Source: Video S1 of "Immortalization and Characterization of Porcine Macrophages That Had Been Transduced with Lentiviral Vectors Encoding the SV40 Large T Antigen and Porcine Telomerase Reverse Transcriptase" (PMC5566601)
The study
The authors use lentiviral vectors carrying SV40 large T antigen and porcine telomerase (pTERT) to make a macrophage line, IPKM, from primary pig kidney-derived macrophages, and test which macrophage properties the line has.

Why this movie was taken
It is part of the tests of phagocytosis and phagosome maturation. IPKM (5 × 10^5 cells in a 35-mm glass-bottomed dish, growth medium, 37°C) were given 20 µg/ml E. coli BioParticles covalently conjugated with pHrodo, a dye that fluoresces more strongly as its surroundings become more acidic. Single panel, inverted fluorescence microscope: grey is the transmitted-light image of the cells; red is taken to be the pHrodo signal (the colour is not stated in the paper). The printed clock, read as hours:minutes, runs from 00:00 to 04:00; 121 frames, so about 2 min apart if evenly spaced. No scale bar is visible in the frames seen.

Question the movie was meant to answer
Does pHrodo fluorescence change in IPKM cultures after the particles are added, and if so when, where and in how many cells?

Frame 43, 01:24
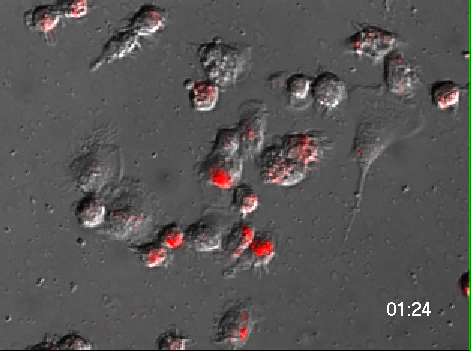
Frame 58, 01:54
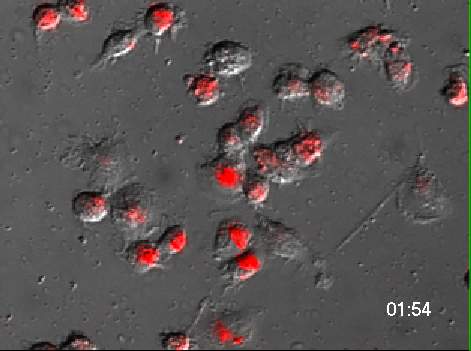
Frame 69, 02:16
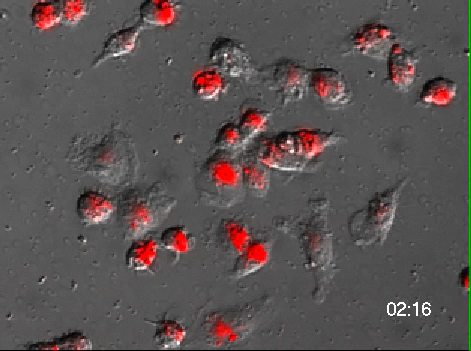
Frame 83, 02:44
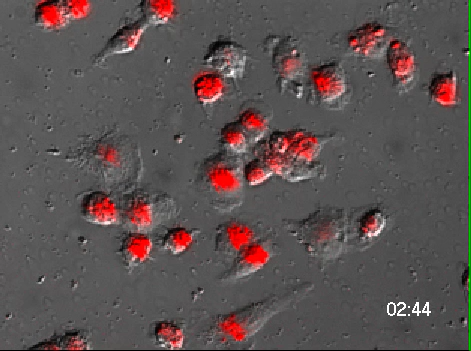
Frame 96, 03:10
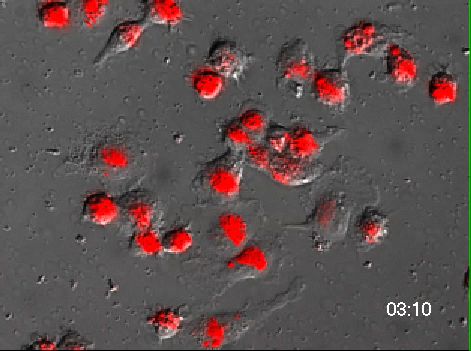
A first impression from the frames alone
Strong acidified loading begins only after each roaming macrophage stops travelling. Seen: the long-tailed cell crosses several cell diameters from about 01:10 to 02:00 with only weak puncta. It contracts and stays put from about 02:10 to 02:30, and its summed signal about triples from 02:16 to 02:44. The wanderer glides and re-spreads until about 03:26 while faint, then settles beside that neighbour and brightens fastest from about 03:30 to 03:52. Two cells show the same order about an hour apart. The notes say motility does not predict load; the timing suggests a sharper idea, that travelling and loading alternate in one cell. Established: in immature dendritic cells, macropinocytosis and fast migration can antagonise each other through shared actin and myosin II. Inference: migration may divert actin from engulfment or delay maturation. Alternatives are thinning of signal in spread cells, simple elapsed time, or slowing caused by the load itself. Two cells cannot establish a rule.

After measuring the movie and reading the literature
Stopping alone does not start particle loading
Two roaming pig macrophages gained most of their acid-sensing particle signal late, after their fastest travel, but one of them had already been parked for about 48 minutes with little gain, and non-travelling neighbours loaded as late, so the movie does not show that travel and loading alternate.

The question is whether a roaming macrophage must stop before its particles light up. Two pale, thin cells at lower right can be followed. The decisive tests, a dye that separates uptake from acidification and many roaming cells, cannot be run on this movie. The test that can be run, whether parking is followed by loading, came out against the rule in one of the two cells.

That cell is the wanderer. From about 02:14 to 03:02 it was parked, a phase the first reader missed, and its signal only doubled, from 6.9k to 14.4k units. Both cells had also sat almost still from 12 to 50 minutes without lighting up, although many neighbours were dark then too. Stopping is therefore not enough.

Whether stopping is necessary remains open. The long-tailed cell fits the description: about 4.4 px/min while faint, then slow, then a rise from 7.5k to 19k between 02:16 and 02:46. It had, however, already grown about threefold during its run, and part of the later jump falls in one frame as the cell rounds up. The wanderer's steepest rise, from 28k to 109k, also follows its last fast glide. I first read the wanderer as brightening faster while gliding; with tighter discs the gain in the fast part of the glide is -32 to +274 units per minute, not reliably different from 101-158 when parked. That point counts for the first reader, or at least not against.

Neighbours offer a simpler account. All 22 tracked ones load, reaching 20k units between 48 and 166 minutes; the roamers do so at 168 and 196. A granular cell outside that set stays in place and reaches 20k between 180 and 210 minutes, later than the long-tailed cell, and three other cells that do not travel far are nearly as late at 156-166. Lateness does not require travel. None of the 22 travels far (paths 32-116 px against 336 and 384), so they cannot test a cost of motility. Figure 3C already plots ten cells with staggered curves. Elapsed time plus cell differences is my preferred explanation (inference, about 0.65).

The idea itself is known: migration and capture compete in immature dendritic cells (PMC4491822), and laden macrophages move poorly (PMC4819607). What is seen is an order of events in two cells of one movie; cause and mechanism are untested, and the proposed alternation is not supported.

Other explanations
1. Travel suppresses uptake or maturation within a cell (first reader). For: L's order, W's last surge, no clear gain in W's fast glide. Against: W parked 134-182 min with slow gain; both parked early and empty; L growing during travel; 4 late non-travellers. Needs two-dye particles and many roamers, which cannot be run here. About 0.15. 
2. Rounding plus a clipped display floor makes signal appear in L. For: clipped background; the 148-150 min step coincides with rounding; in a simulation a 4 px blur lowers the sum above a floor of 20 from 12.2k to 8.2k. Against: radius of gyration of L's red stays about 6-8 px across the step; W's red area grows from 270 to 891 px at 186-240 min. Sufficient alone about 0.05; likely adds to L's step. 
3. Load slows the cell. For: bead-laden zebrafish macrophages migrate poorly. Against: L slows while carrying only about 12% of its final load; W moves again after a first load. About 0.05. 
4. W gains cargo or debris through contact with L at about 03:20-03:40. For: beaded debris lies between them and W's surge begins there. Against: L does not lose signal at 206-222 min. Untested. About 0.10, as a trigger of W's surge.

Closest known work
Nearest: PMC4491822 (Chabaud 2015; opened, passages read): in immature dendritic cells migration and antigen capture are antagonistic through myosin IIA. Same idea; differs in cell type, confinement, fluid cargo and direct uptake measurement. Left as new here: nothing established, only a two-cell lead in a pig macrophage line. PMC4819607 (Berg 2016; opened): macrophages slow transiently after engulfment and bead-laden ones migrate poorly; opposite causal direction. PMC5715939 (opened): J774.1 speed with Candida falls over 1 h. PMC3809565 (opened): migration and engulfment of Candida tracked as separate stages. PMC9715978 (opened): same group's pig lung line, same assay, mean intensity only. PMC5012892 (term search only, no match). PMC3926956 (not available): title says macropinocytosis is incompatible with chemotaxis.

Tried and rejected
Rejected on recheck: W brightening faster during its second glide (disc-size dependent, checks versus 37). Rejected on recheck: the two roamers being the last of all cells to load (an untracked granular cell is later than L). Speed-growth lag correlations: no consistent sign across the two cells. Path length against load in 22 neighbours: rho 0.21, p 0.35, but none travels far, so no real power. Neighbour tracks rest on red and are unreliable before red appears or in touching pairs. A check returned nothing and was rerun as a check. No repeated or spliced frames in the frame differences. No focus or bleaching control; values are 8-bit overlay, not raw fluorescence.

